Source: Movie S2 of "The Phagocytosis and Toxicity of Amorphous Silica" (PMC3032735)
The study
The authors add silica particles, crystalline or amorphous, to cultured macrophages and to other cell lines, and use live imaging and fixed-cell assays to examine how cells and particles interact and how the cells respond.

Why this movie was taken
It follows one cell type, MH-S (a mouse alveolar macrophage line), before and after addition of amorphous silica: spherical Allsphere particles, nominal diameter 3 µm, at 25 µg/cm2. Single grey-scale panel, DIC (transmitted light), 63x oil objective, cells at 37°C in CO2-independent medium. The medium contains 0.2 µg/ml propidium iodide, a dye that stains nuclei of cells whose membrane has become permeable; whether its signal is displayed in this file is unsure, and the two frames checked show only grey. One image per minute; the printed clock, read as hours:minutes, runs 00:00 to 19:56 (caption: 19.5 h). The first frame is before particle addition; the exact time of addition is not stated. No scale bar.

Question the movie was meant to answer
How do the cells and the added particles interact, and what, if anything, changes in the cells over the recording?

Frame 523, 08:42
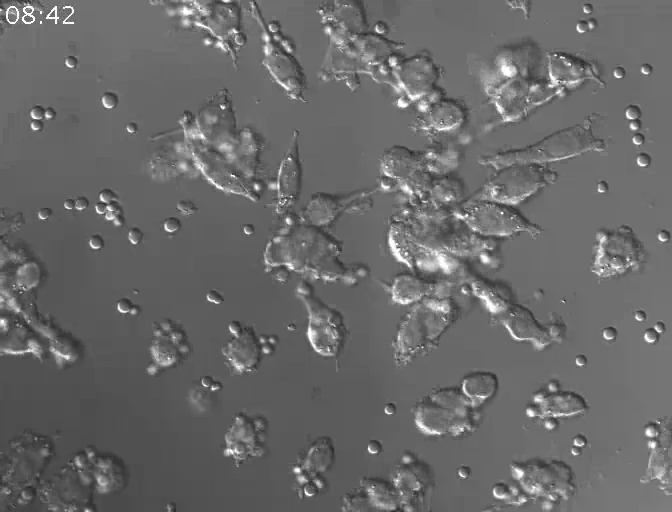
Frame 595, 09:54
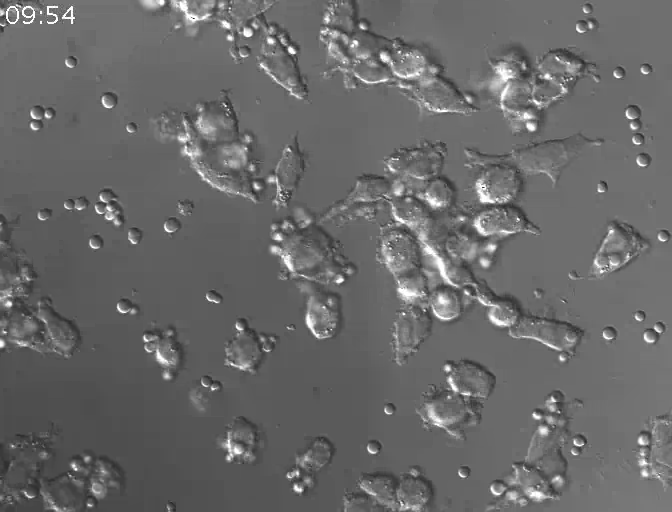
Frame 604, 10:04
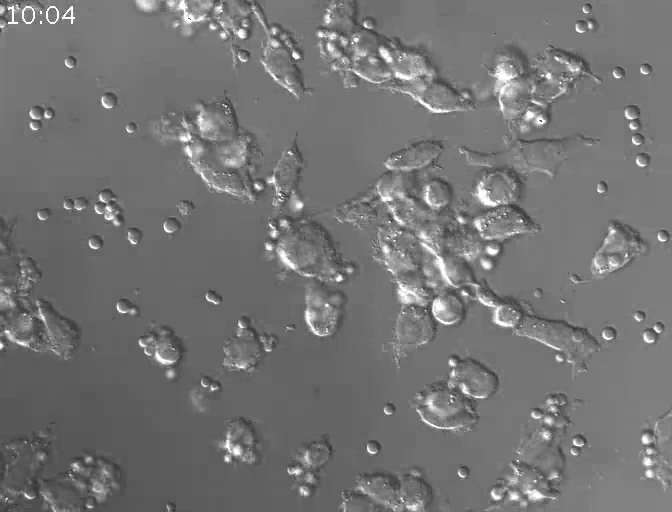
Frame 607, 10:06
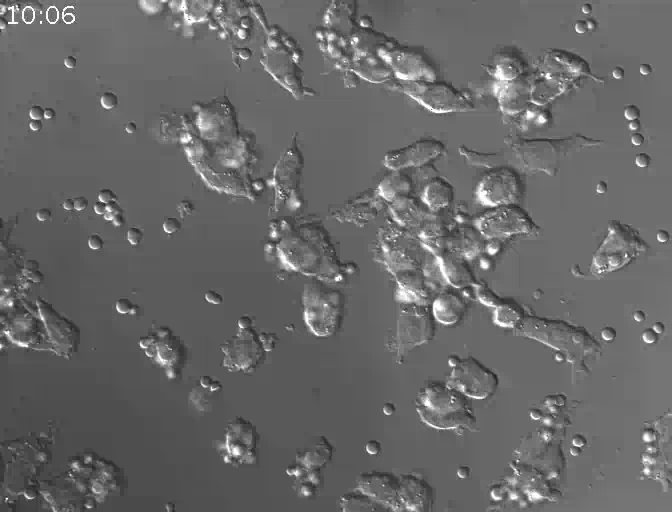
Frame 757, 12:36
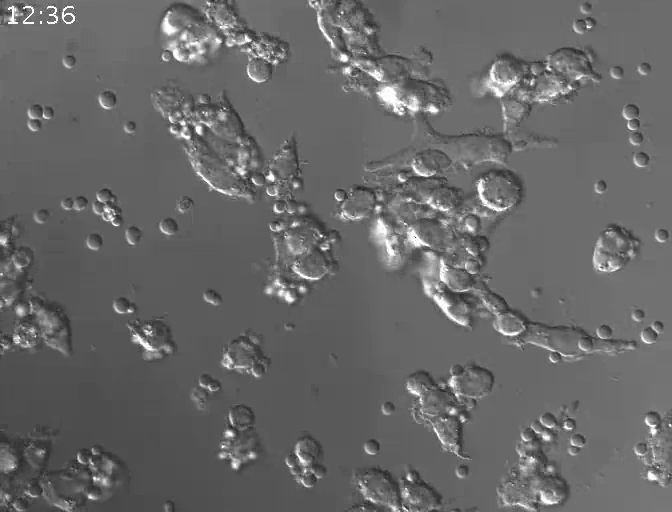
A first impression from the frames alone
Uncaptured silica particles hold cell-like fragments for hours. Seen: the sphere pair has nothing beside it at 07:58. By 08:32 a faint, blurred patch lies against it and stays to 19:56, gaining texture from about 15:24. The oblong particle is bare at 13:40; by 14:16 a granular body touches it, looks stretched at 14:48, compacts by 15:24 and remains to the end. The notes mention neither. Inference: debris from dying or detached cells sticks to silica on the substrate, so free particles may become coated with membrane or protein. Known: adsorbed proteins and lipids can change how macrophages recognise particles. Small motile cytoplasts or settled debris unrelated to silica are alternatives.

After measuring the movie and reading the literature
Cell scrap sat on glass before meeting silica
One of two cell scraps found beside free silica had first stayed nearly seven hours on bare glass about 1 µm from another bead, so these two cases do not show that silica is what holds such scraps.

First, what could not be tested: whether cell debris lands or stays on silica more than on glass. A landing census found both events but almost no other genuine fragments to compare, and nothing is labelled.

Seen: two of two reported bodies do rest beside uncaptured silica to the end. The blurred patch is absent at frame 505 and present at 507. The granular body reaches the doublet between frames 825 and 827. The patch's 'gain in texture' is probably focus: it was sharper during an earlier focus excursion than at 15:24, although the overall link with sphere sharpness is weak (Spearman -0.28).

The new fact concerns one of the two. Followed backwards, the granular body did not fall from a dying cell onto the doublet. From frame 417 to 821, about 6 h 44 min, it stayed at one spot on glass, about 1 µm from a sphere. It then hopped 12-14 µm within one sampling step and stayed at the doublet for about 6 h 10 min. Matching texture is seen earlier under the edge of a rounded cell that later swells and fades; that this cell is the parent is an inference.

So one body stayed about equally long without visible contact and with it. This weakens the silica-capture reading but does not refute it. The first sphere was close, the gap narrows at some frames, automatic segmentation sometimes merged the two, and a thin tether cannot be excluded. All three resting sites are on or near spheres, while ground near static particles is 18% of bare area. With two cases chosen for touching silica, none of this yields a rate.

Whether the body is active is also open. Its image changes between frames far more than a sphere's (mostly 0.4-0.8 against 0.93-0.99), but its area varies only 10% on glass, its wobble there is confined within a limited tracking window, and after frame 1031 its displacement no longer levels off. A swaying scrap and an anucleate fragment both fit.

The COS7 movie has one granular body with no silica touching it, perhaps over a cell; the dextran movie is too short. The parts of the source paper read, and Figures 1, 6 and 7, do not mention fragments; Figures 2-5, S1 and S2 were not opened.

Nearest known: the 'footprint of death' (PMC12528690). I judge this probably an unlabelled case of that kind or related debris. The observation stands; silica-specific sticking and coating remain untested.

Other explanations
1. Silica captures debris (first reader's inference), about 20%. For: stop at the doublet; all three resting sites of the two bodies lie on or within about 1 µm of a sphere; membranes bind silica in vitro (abstract only). Against: long stay beside, not visibly on, the first sphere. Coating of particles was not tested at all.
2. Motile anucleate fragment, about 15%. For: changing outline with arms, 70 px hop, no levelling of displacement after frame 1031. Against: confined wobble on glass, then one abrupt hop; modest area change (CV 0.10); passive swaying would look similar.
3. Remnant of a living neighbour (retraction or migrasome-like) rather than of the swelling cell, about 20%. For: it is seen before that cell swells. DIC cannot separate these.
4. Optical or compression artefact, below 3% for the bodies; block artefacts do inflate fine texture and shape change. The patch's texture gain is probably focus.
These are not mutually exclusive.

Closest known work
PMC12528690 (passages opened), nearest: dying adherent cells retract and leave actin-rich membrane 'footprints' stuck to the dish that round into vesicles of about 2 µm. Same: remnant fixed at the edge of a dying cell. Differs: many labelled vesicles, defined apoptosis; here 1 unlabelled scrap of about 3 µm, seen before the cell swells. Left as new: only its later hop to, and stay at, a free silica doublet (n=1).
PMC4552846 (abstract only): anucleate fragments of Dictyostelium and leukocytes bleb; there they were cut mechanically.
PMC12430645 (abstract only): lipid membranes on mesoporous silica; cell-free.
PMC3032735 (source, partly opened): same movie, fragments not mentioned in what was read.

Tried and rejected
Landing census from frame 241: found both events, but most of 87 blobs were cell edges, small specks or compression blocks, so no near-silica versus bare-glass rate could be made. It did reveal the body's earlier positions (frames 649, 823, 825). Same detector on COS7: no long-lived landing, mostly noise, 31% bare area, so weak as a negative control. Automatic segmentation of the body in a check merged it with or swapped to the sphere; positions come from the fixed-window centroid in a check. Source of the patch sought by eye in frames 499-507: not found. Only every second frame is decoded, so the hop's path and the patch's arrival are unresolved.

